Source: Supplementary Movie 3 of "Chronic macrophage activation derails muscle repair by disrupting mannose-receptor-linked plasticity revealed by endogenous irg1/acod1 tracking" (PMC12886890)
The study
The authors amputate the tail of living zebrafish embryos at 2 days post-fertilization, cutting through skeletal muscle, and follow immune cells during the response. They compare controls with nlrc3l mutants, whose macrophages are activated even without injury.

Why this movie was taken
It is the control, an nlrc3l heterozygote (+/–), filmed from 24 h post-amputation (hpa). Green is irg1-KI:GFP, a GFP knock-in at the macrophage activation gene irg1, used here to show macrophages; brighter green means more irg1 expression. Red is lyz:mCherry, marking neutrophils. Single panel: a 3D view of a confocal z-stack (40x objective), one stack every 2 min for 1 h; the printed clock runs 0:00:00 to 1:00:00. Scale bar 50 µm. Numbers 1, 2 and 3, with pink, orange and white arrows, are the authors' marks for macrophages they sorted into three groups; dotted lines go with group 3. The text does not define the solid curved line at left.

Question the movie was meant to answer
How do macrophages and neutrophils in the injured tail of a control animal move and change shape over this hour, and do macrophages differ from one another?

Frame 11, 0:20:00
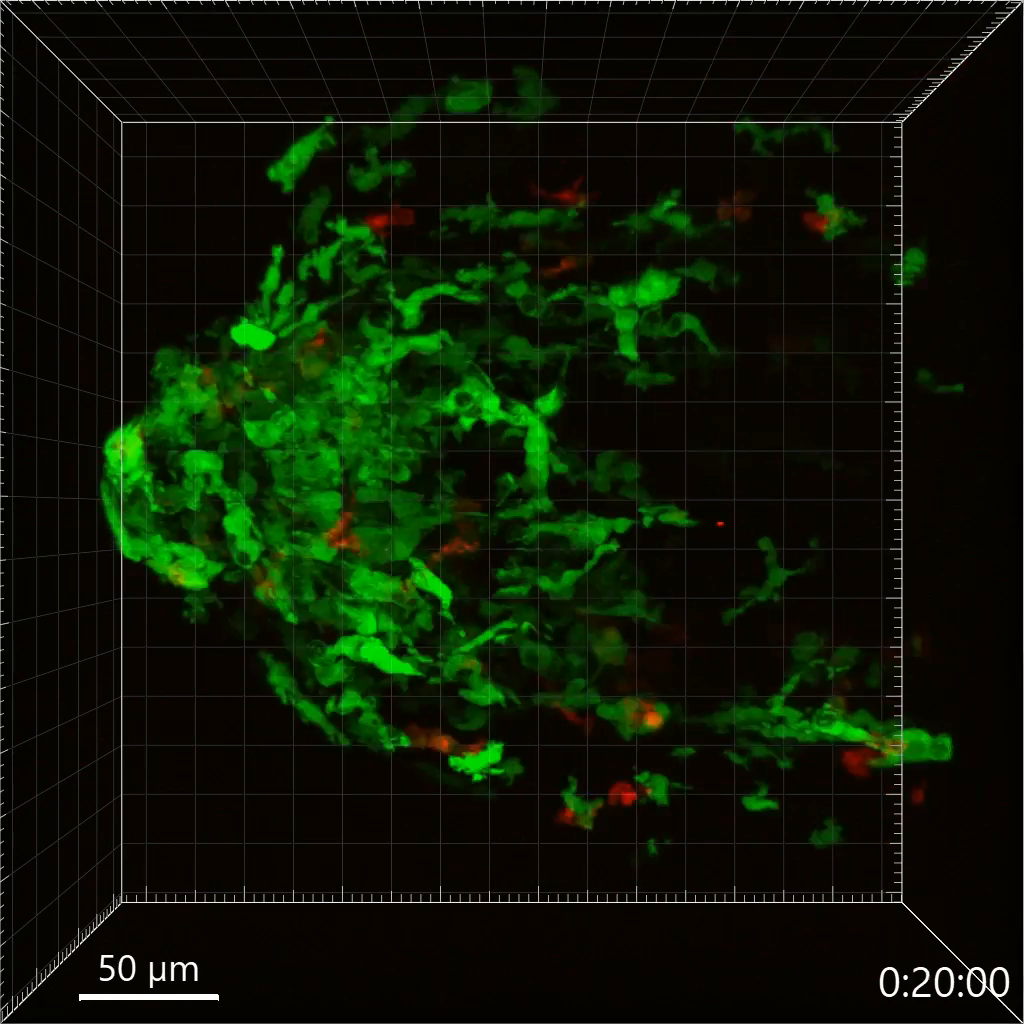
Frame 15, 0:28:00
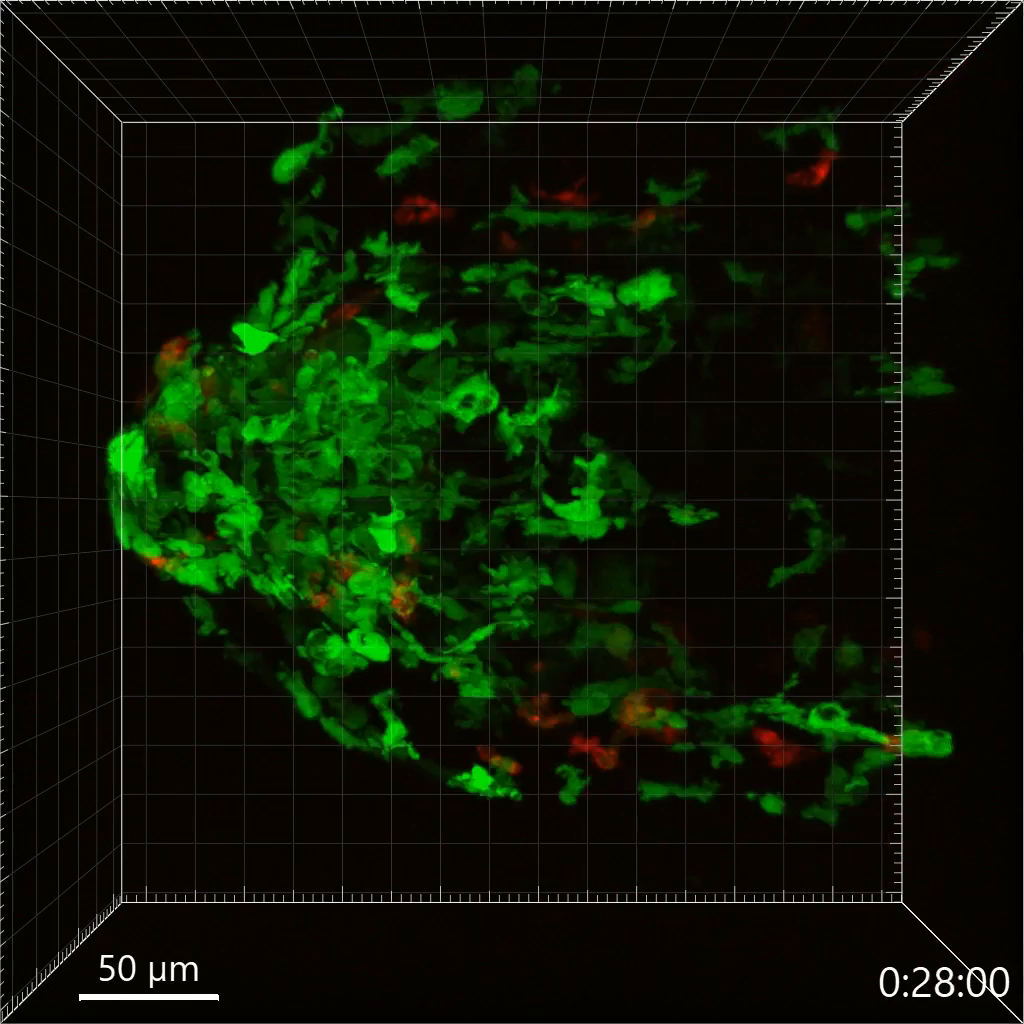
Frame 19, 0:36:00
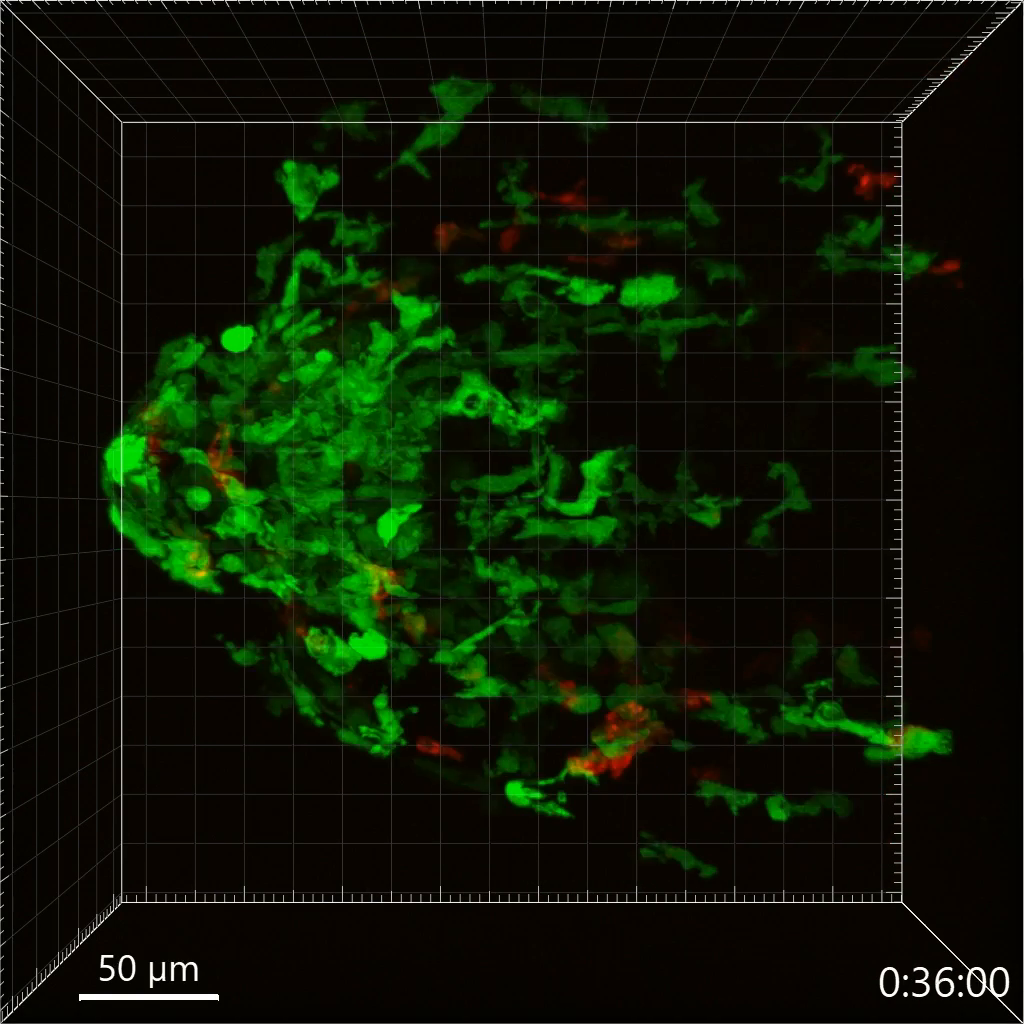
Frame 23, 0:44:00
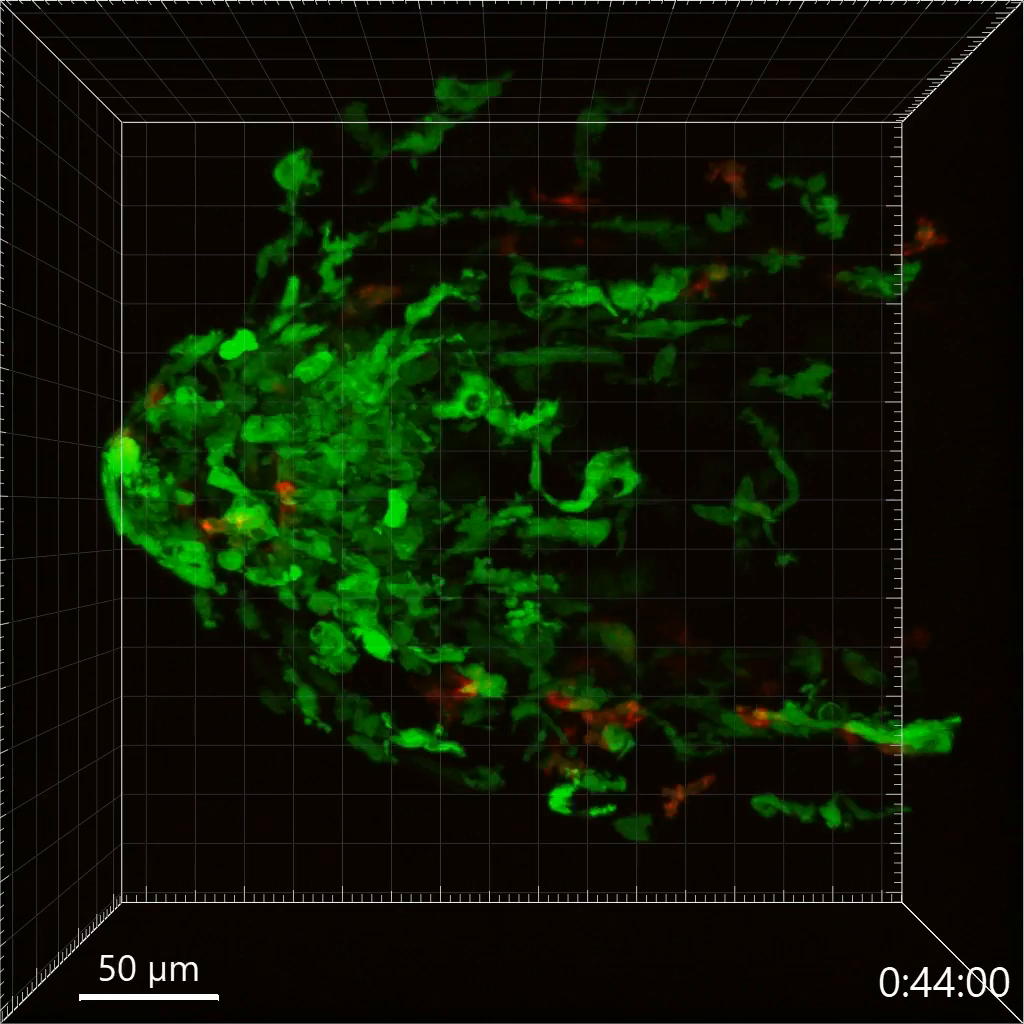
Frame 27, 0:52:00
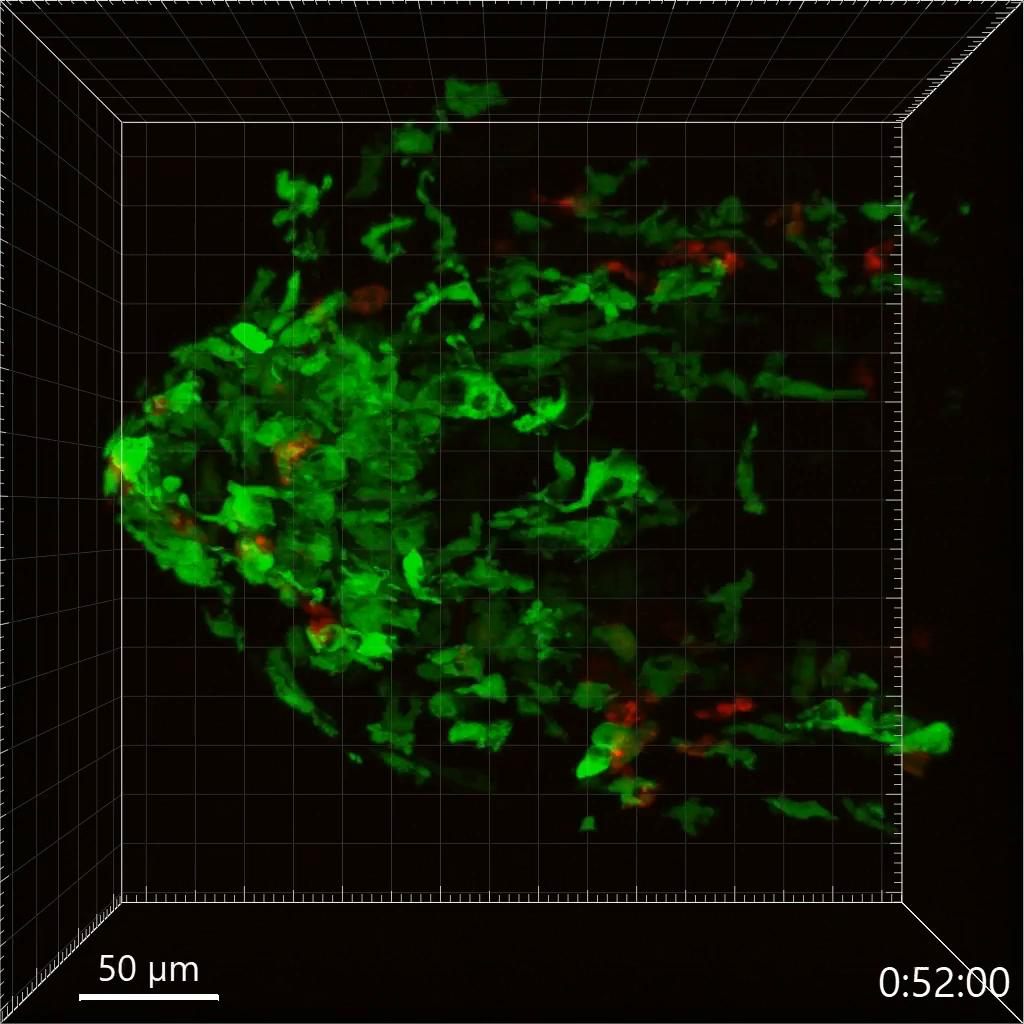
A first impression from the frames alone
A brief neutrophil gathering around one macrophage away from the cut. Seen: several lyz-positive cells pack around an irg1-positive body by 0:34 and loosen by 0:40, with some remaining afterward. Known: neutrophil swarms are usually described at fresh damage, and resident macrophages can cloak damage to prevent them. Inference: a small late swarm away from the wound suggests a secondary trigger such as a dying cell, and the macrophage could be the target or the brake.

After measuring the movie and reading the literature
Brief neutrophil huddle beside the injured tail
In one fish, a day after its tail was cut, about four neutrophils packed around a green, macrophage-like body for about four minutes and then parted; this may be a small example of the short-lived swarms already known in fish wounds, but chance meeting in a busy neutrophil lane is just as likely.

What cannot be tested comes first. This is one event in one animal, in a rendered projection without depth, and with no marker of cell death or swarm signalling. The raw z-stack and counts in sibling animals are not available. The position-matched chance test came out against a clear swarm.

The gathering itself is real in the pixels. One day after the cut, red neutrophil area within 20 µm of a ventral spot rose from 205-254 to 335 and 328 µm² at 0:34-0:36 and fell to 187, 178 and 121, while the flank total stayed in its usual range. Three thresholds give the same peak. About four cells (three to six) were packed together, with red around a green core, and a compact green body remained when they parted.

Two things weaken the first reader's story. First, the place was not new: it was the densest red spot on this flank in 21 of 21 frames from 0:20 onward, and a large round red cell sat there before the packing. Second, only one or two of the roughly four cells travelled far to get there; another was already about 15 µm away at 0:24, and a stump-side cell went past. Nor did the spot simply empty: its share of the flank's red was back at 68% at 0:46 and 0:56, because neutrophils elsewhere on the flank had gone.

Evenly scattered cells would rarely pack like this (p = 0.002-0.005). Cells drawn from their usual positions do so at p = 0.01-0.03 per frame, about 0.12-0.24 over the movie, and a coarser count gives 0.25-0.87. Neither of two independent movies offers a fair repeat.

The paper does not report the event in the parts examined. Figure 4e prints 0:26 and 0:58. Supplementary Figures 11 and 13 show neutrophils intermixed with macrophages and lying along the ventral edge, which is what a busy lane would look like. The nearest known result is Isles and colleagues, who found clusters lasting under an hour in 14% of tail-cut larvae and rounded pioneer neutrophils at swarm centres. What would be left as new is only the time, 24 h, and the place, about 185 µm from the stump.

My reading: chance pile-up in a preferred lane (45%) and a small known-type swarm (40%) are nearly tied. A new dying cell, or the macrophage as target or brake, is untested and unlikely on what is visible. Interest is low.

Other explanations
1. Small transient swarm centred on a rounded neutrophil, about 40%. For: a large round red cell over a green body at the focus in frames 14-17, before the packing; duration under 1 h, as in published transient swarms; a rounded non-motile pioneer precedes arrivals in print. Against: about 4 cells, two frames, 1 event, 1-2 distant arrivals; nulls above; no reporter of swarm signalling.
2. New trigger away from the wound, such as a dying cell (the reader's view), about 8%. For: focal and short. Against: the focus predates the packing by at least 10 min; no burst or fragments noticed, a green body persists; in Supplementary Fig. 13 damaged muscle at 24 hpa is near the stump, though this is phalloidin in other animals and would not show a single dying cell. No death marker, so untested.
3. Macrophage as target or brake, about 4%. For: green core; a bright macrophage at the site by about frames 26-31. Against: macrophages are everywhere on this flank; that macrophage arrives after the cells part; core identity over time is unsure, and weak irg1 signal occurs in some control neutrophils (7.6%). Untested.
4. Cells at separate depths only, about 3% alone (it could add to the chance reading). For: rendered projection. Against: outlines wrap. z is not available.
5. Artefact: not supported; flank total is steady, three thresholds agree.

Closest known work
Nearest: PMC8298094 (Isles 2021, opened in passages). Zebrafish tailfin transection: 14% of 14 larvae had clusters lasting under 1 h that form and dissipate, 50% persistent swarms; a pioneer neutrophil rounds up and becomes the centre. Same: tail cut, brief clusters, rounded cell at the focus. Differs: first 6 h, at the wound, no macrophage label in the passages read. Left as new if real: 24 h, about 185 µm from the stump, around a green body.
PMC7372224 (Poplimont 2020, opened in passages): swarms at the CHT and ventral fin boundary, small clusters included, with LTB4 and calcium alarm on contact with necrotic tissue; mentions macrophage cloaking and a possible macrophage role in ending swarms. Differs: fresh focal wounds.
PMC8648768 (swarm control comment, search listing only, not opened): cites the macrophage cloaking study of Uderhardt 2019, which I could not open.
PMC7604347 (larval heart and fin injury, abstract opening only): neutrophil and macrophage migration.

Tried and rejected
Withdrawn after checking: arrivals from both sides (the lower cell was already nearby and the stump-side object passed by); a second dense group in frames 1-4 as a repeat (the densest spot is at a different place in each of frames 1, 3 and 4, and at frame 1 the cells are loosely spaced in a check, so it is not a tracked cluster). Brightening: rejected, flank total steady. Threshold choice: three thresholds agree on the peak at frames 18-19. Uniform-placement null: too generous. K-means count null: blunts merged blobs but is reported. Radial profiles re-pick the brightest green pixel and jump to another macrophage in some frames (21, 24 onward), so only frames 18-20 are used. New dying cell: no sign, no marker.

